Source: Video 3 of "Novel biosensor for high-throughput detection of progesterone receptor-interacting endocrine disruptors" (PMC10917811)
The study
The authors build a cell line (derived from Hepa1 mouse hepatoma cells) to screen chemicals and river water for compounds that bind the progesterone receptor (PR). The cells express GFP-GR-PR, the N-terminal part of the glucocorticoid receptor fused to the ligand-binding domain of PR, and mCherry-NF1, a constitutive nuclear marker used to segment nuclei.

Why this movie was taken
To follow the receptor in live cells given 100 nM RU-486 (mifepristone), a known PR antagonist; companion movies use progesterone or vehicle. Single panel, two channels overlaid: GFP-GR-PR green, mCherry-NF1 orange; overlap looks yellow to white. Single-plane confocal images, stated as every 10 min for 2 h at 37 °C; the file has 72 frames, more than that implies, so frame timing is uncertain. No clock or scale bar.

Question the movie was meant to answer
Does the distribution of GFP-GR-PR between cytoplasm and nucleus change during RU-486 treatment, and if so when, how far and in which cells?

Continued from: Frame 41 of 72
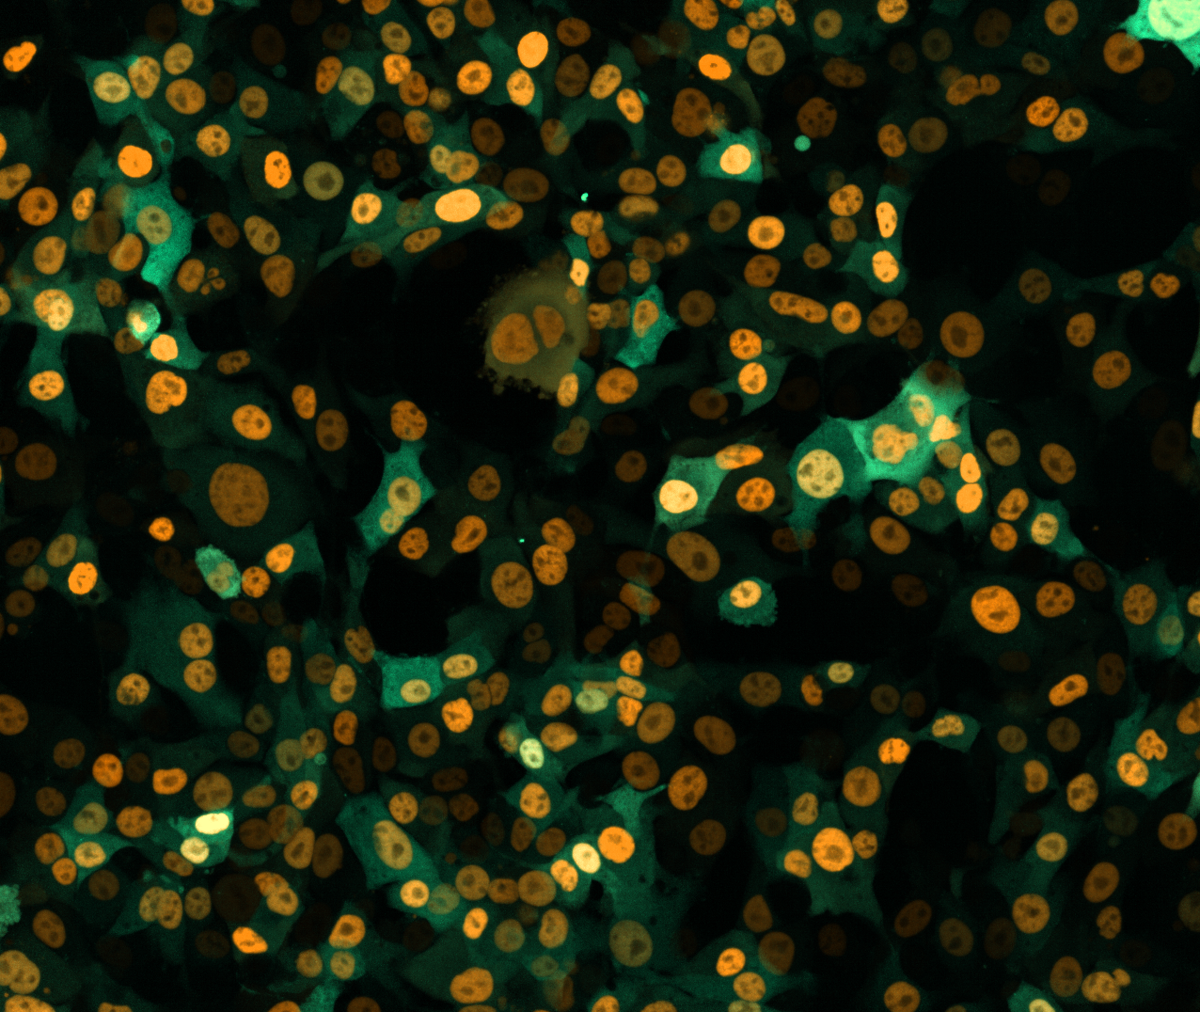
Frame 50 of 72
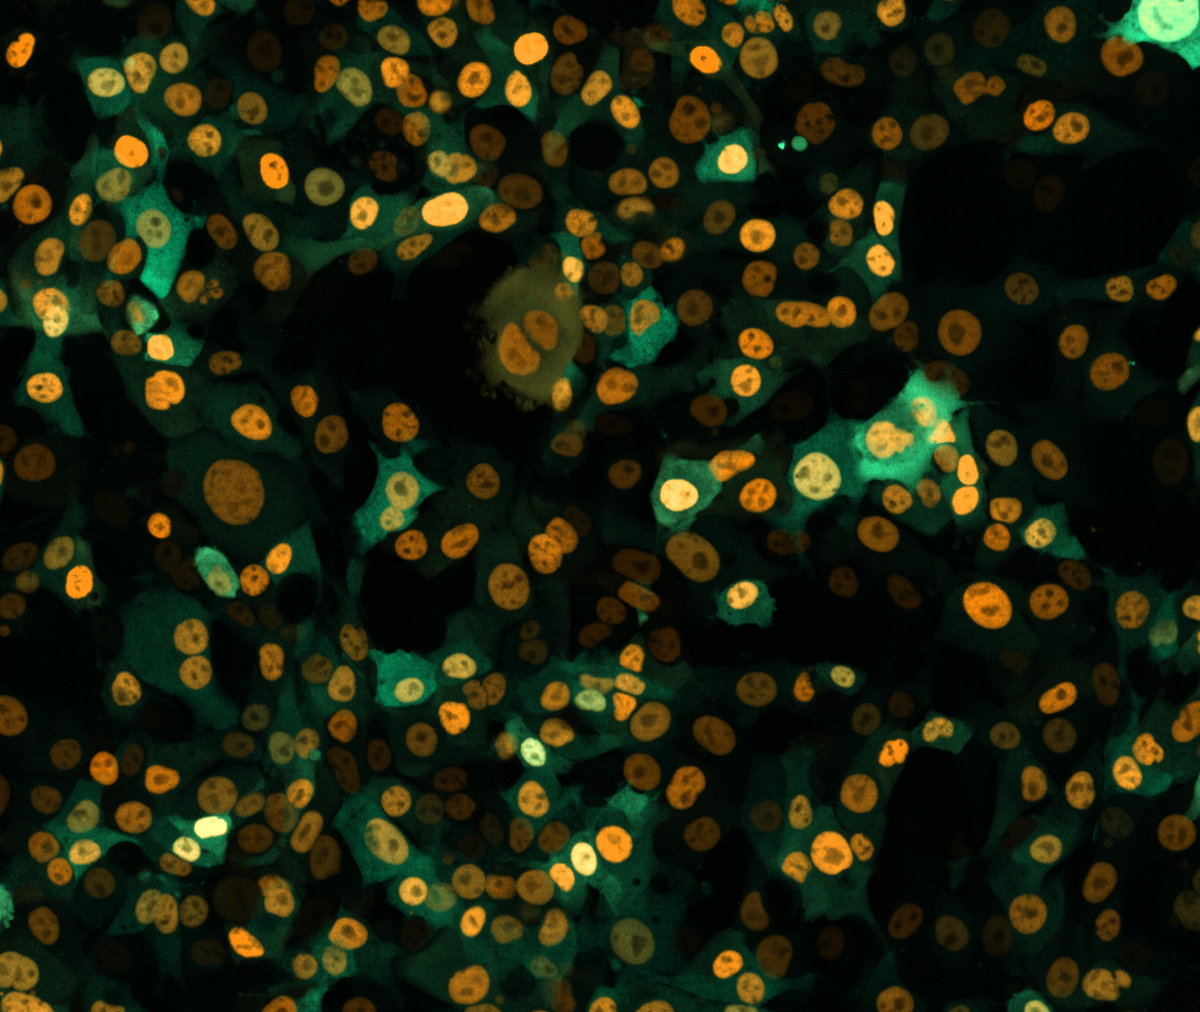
GFP-GR-PR continues to accumulate in nuclei: the typical nuclear-to-cytoplasmic ratio is about 1.2, and about two thirds of expressers are nuclear-biased. The large-nucleus expresser has reached about 2. Its cytoplasm has drawn in above the nucleus, next to an enlarged dark gap, but contraction does not explain the change, because the nucleus itself has brightened steadily. Visible cytoplasmic receptor remains in most cells, so import is still incomplete.

The two daughters of the cell near the upper edge have flattened and recovered NF1-marked nuclei, which began to reappear about four frames after cleavage. Re-formed envelopes are again importing and retaining NF1, completing a normal-looking division in the presence of the drug.

Expressers are reshaping in both directions: the square-edged one by the lower gap has become ragged, while a small, ragged one nearer the left edge has smoothed into an oval. Local shifts between actin protrusion and contraction probably drive this.

The binucleate cell has become rounder, its bead-like knobs giving way to a ragged fringe with small pieces that look detached. Blebs or retraction remnants could both leave these, and its nuclei, though tilted and narrower in profile, remain intact.

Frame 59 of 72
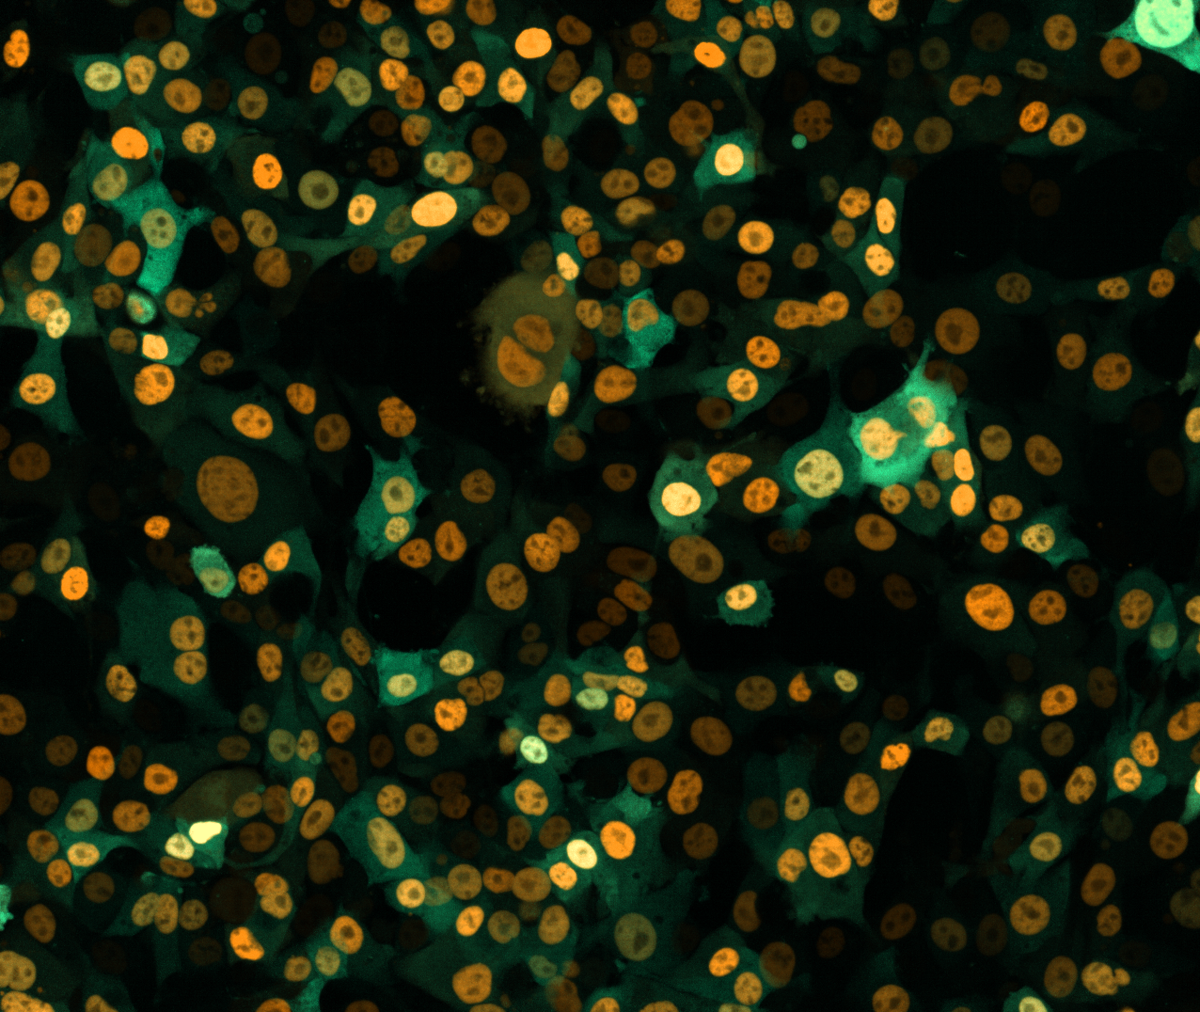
GFP-GR-PR is still shifting into nuclei across the population, with a typical ratio of about 1.3 and about three quarters of expressers nuclear-biased. The large-nucleus expresser has levelled off near 2, with import and export perhaps close to balance there, while the star-shaped cell has only now reached an even distribution. Cells thus differ in pace as well as extent.

A new NF1 dispersal has just begun. Just above the brightest small nucleus in the lower-left cluster, a cell whose rounded NF1-marked nucleus was intact one frame earlier now has faint NF1 spread through its whole body, still slightly brighter where the nucleus was. Release within one frame fits nuclear envelope breakdown, as in the cell that divided earlier near the upper edge; chromosomes are not yet distinct, so envelope rupture cannot be excluded at this frame. The mixing of GFP with it is not receptor import.

The square-edged expresser has pulled in its ragged points and smoothed again along the gap, while the bright neighbour of the large-nucleus cell has extended a thin spike, consistent with continuing actin remodelling. The binucleate cell's nuclei have shifted and reoriented but remain intact.

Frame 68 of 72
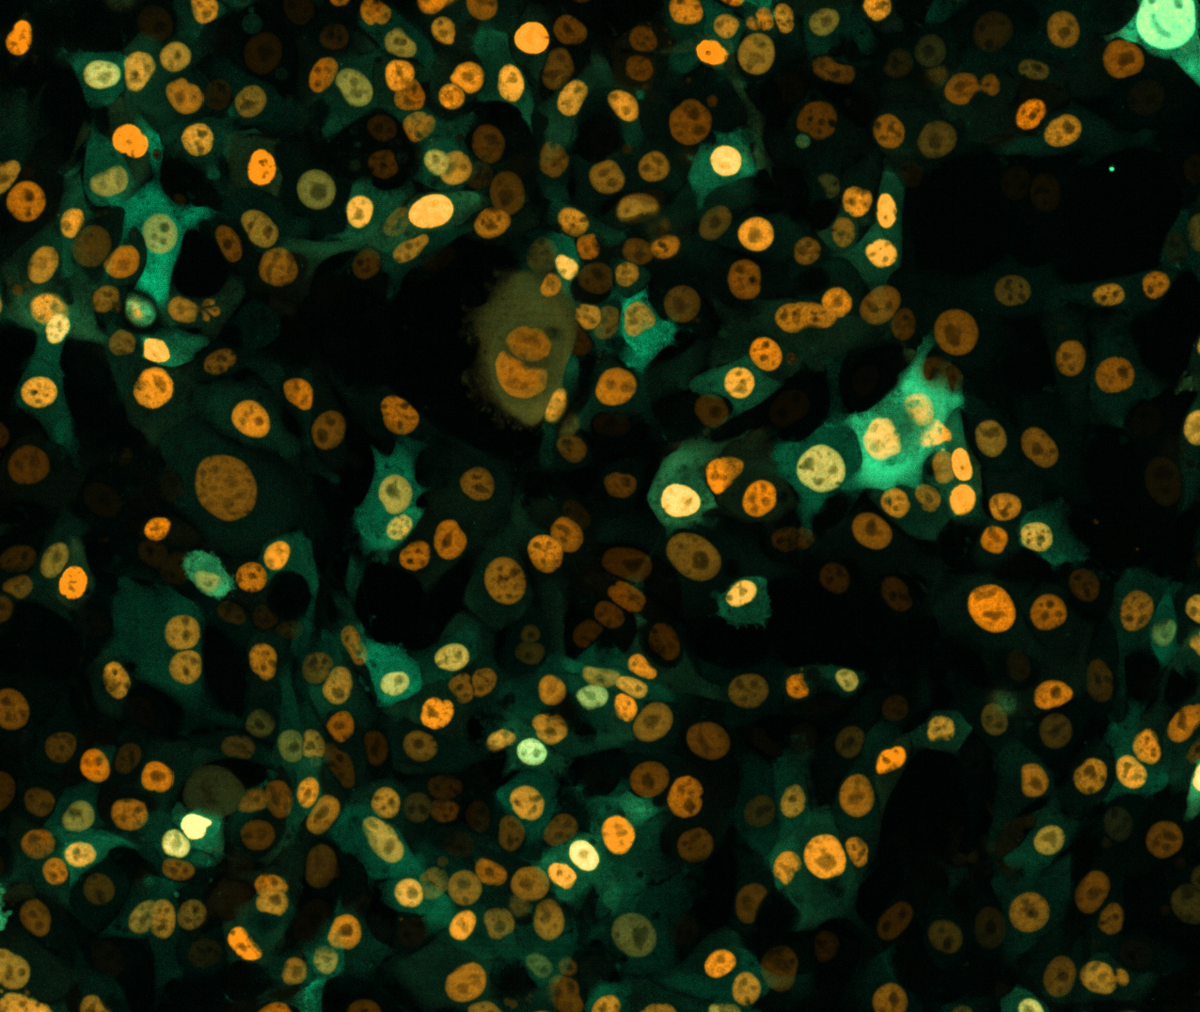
GFP-GR-PR is now mostly nuclear-biased: the typical ratio is about 1.5, and more than four in five expressers have more receptor signal in the nucleus than around it. The large-nucleus expresser holds at about 2.1, with receptor still visible in its cytoplasm. Import is therefore real but partial; whether RU-486 leaves some receptor tethered or export returns it cannot be read from position alone.

The cell with dispersed NF1 has drawn its spread body into a compact, smooth disc over the last nine frames. An irregular central mass that excludes both NF1 and GFP has been visible since the frame after dispersal, most likely condensed chromosomes, so mitosis is now much the best reading. In other dividing cells, released adhesions and a stiffened actomyosin cortex produce this rounding.

The square-edged expresser has extended a pointed sheet along the gap, probably by actin-driven protrusion, while its nucleus has become clearly receptor-rich, with a ratio of about 1.5. The binucleate cell has lost most of its knobs and debris along its lower margin and smoothed there, with both nuclei intact, so its blebbing or ruffling appears reversible.

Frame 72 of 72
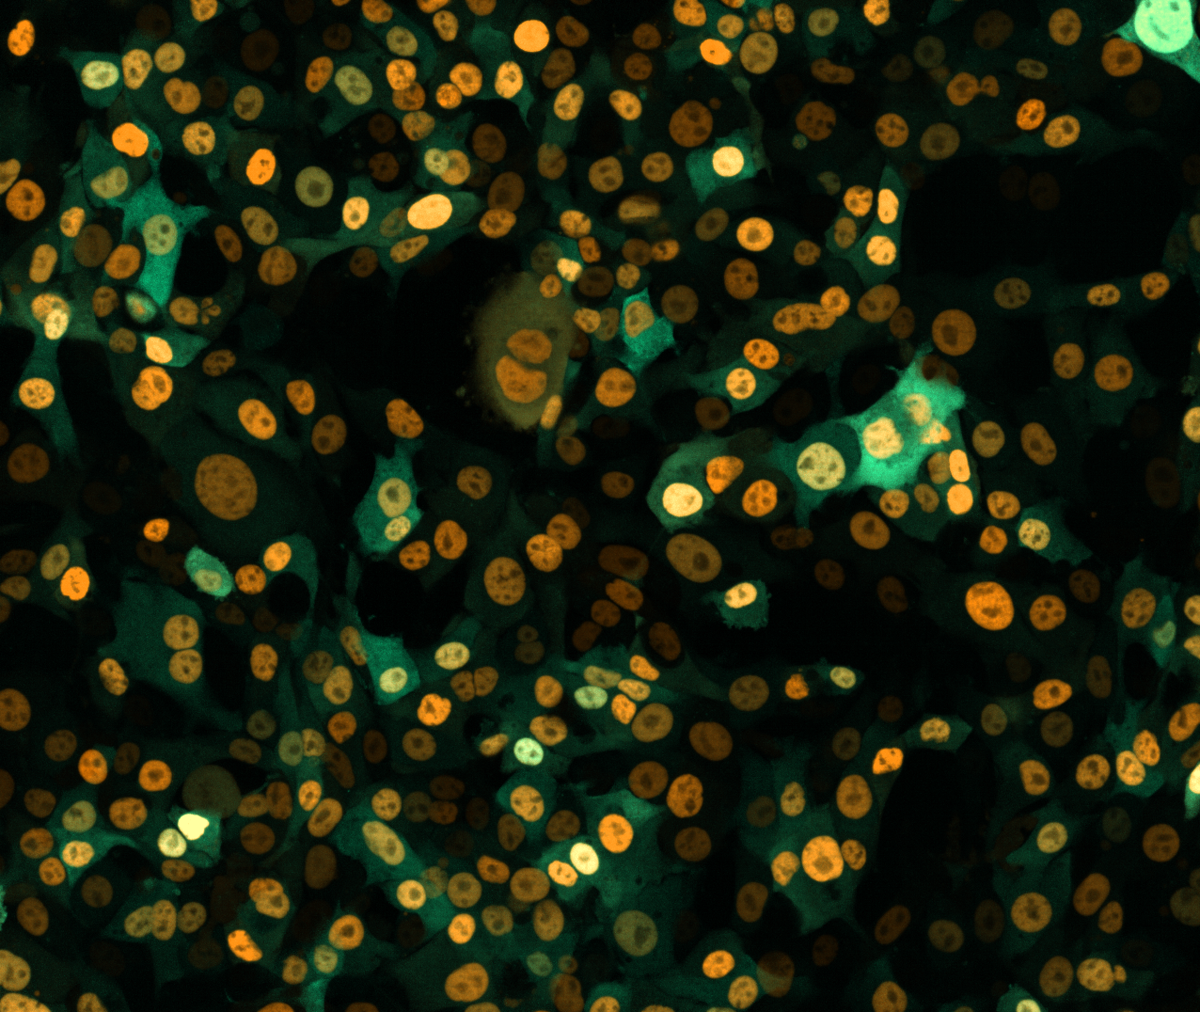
GFP-GR-PR ends the movie redistributed: the typical expresser's nuclear-to-cytoplasmic ratio is about 1.5, against 0.6 at the start, and about 83% of expressers are nuclear-biased, against 10%. Cytoplasm remains visibly labelled in most of them, and the ratio is still edging upward, so import during RU-486 treatment is slow and incomplete. Low-level expressers have shifted too, though their dim GFP hides it beneath NF1. The slender cell beside the binucleate one lags, with a nucleus still dimmer than its cytoplasm.

The rounded cell with dispersed NF1 stays a smooth disc with a chromosome-like dark mass and no cleavage furrow, 13 frames after breakdown. The cell near the upper edge had cleaved by 11, so this one is not much delayed.

Low in the field, the dim disc that carried a metaphase-like bar until about frame 61 has narrowed and put out extensions over the last few frames. It may be leaving mitosis and spreading again, but two daughters are not resolved.

The binucleate cell has smoothed more of its gap-facing edge and kept both nuclei intact and poor in GFP, supporting reversible surface activity and little receptor import.

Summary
GFP-GR-PR rests mainly in the cytoplasm at frame 1, probably in chaperone complexes, and moves slowly and only partly into nuclei during RU-486 treatment. The typical expresser's nuclear-to-cytoplasmic GFP ratio rises from about 0.6 to 0.7 by frame 14, 1.0 by frame 32, 1.3 by frame 59 and 1.5 by frame 72, when it is still edging up. Nuclei gain GFP as cytoplasm loses it, which fits import. Meanwhile cell edges protrude and retract, and three cells disperse their NF1 abruptly, at frames 22, 30 and 59. One of these divides completely, another holds a metaphase-like plate for a long time, and the third is still rounded at the end, so the cells remain able to enter mitosis. If the frames span 2 h, they are about 1.7 min apart. The division supports this: cleavage follows envelope breakdown by 10 to 11 frames, about 18 min at that spacing but nearly 2 h at 10 min per frame. Published mitotic entry-to-anaphase times are about 30 min in A549 and 52 min in HeLa cells (PMC3180452).

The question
Answered: yes, GFP-GR-PR shifts toward the nucleus, gradually and incompletely. The share of expressers with a receptor-richer nucleus rises from about 10% to 83%, and dim as well as strong expressers respond. The rise emerges around frames 9 to 14, roughly 15 to 20 min at 1.7 min per frame, though the moment of drug addition is not shown. The companion movies, identified by file order and behaviour, supply the controls: with vehicle the ratio stays near 0.65 throughout, and with progesterone it passes 1 by about frame 10 and reaches nearly 6. The shift thus goes with RU-486, but is slower and far smaller than with progesterone. NF1 brightness stays constant, so bleaching does not create it. Why RU-486 gives only partial import, through incomplete chaperone release or continued export, is not shown, and import does not reveal transcriptional activity.

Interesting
Import differs between neighbours. The large-nucleus expresser reaches a ratio of about 2, while the slender cell beside the binucleate one stays below 1. Strong expressers respond at least as well as dim ones, so saturation of import by too much receptor is an unlikely general cause. I am confident of the difference and unsure of its cause. Repeating this with z-stacks and a nuclear-export inhibitor would test thickness and export.

One cell low in the field keeps a bar that excludes NF1 from soon after frame 22 to about frame 61, then narrows and extends without clear daughters. This looks like a prolonged metaphase, far longer than the cell that cleaved within 11 frames. I am moderately confident of the stage; one cell cannot link the delay to RU-486, light exposure or anything else. A DNA dye and counts of mitotic duration with vehicle would test it.

The binucleate cell has both signals in its cytoplasm, alternately ragged and smooth edges, and two intact nuclei whose GFP stays about half the cytoplasmic level throughout. It may be a stressed or polyploid cell with autofluorescence or leaked NF1, in which case its cytoplasmic signal need not be receptor. I am confident it does not respond but not why. Spectral imaging, unlabelled parental cells and a membrane-integrity dye would help.

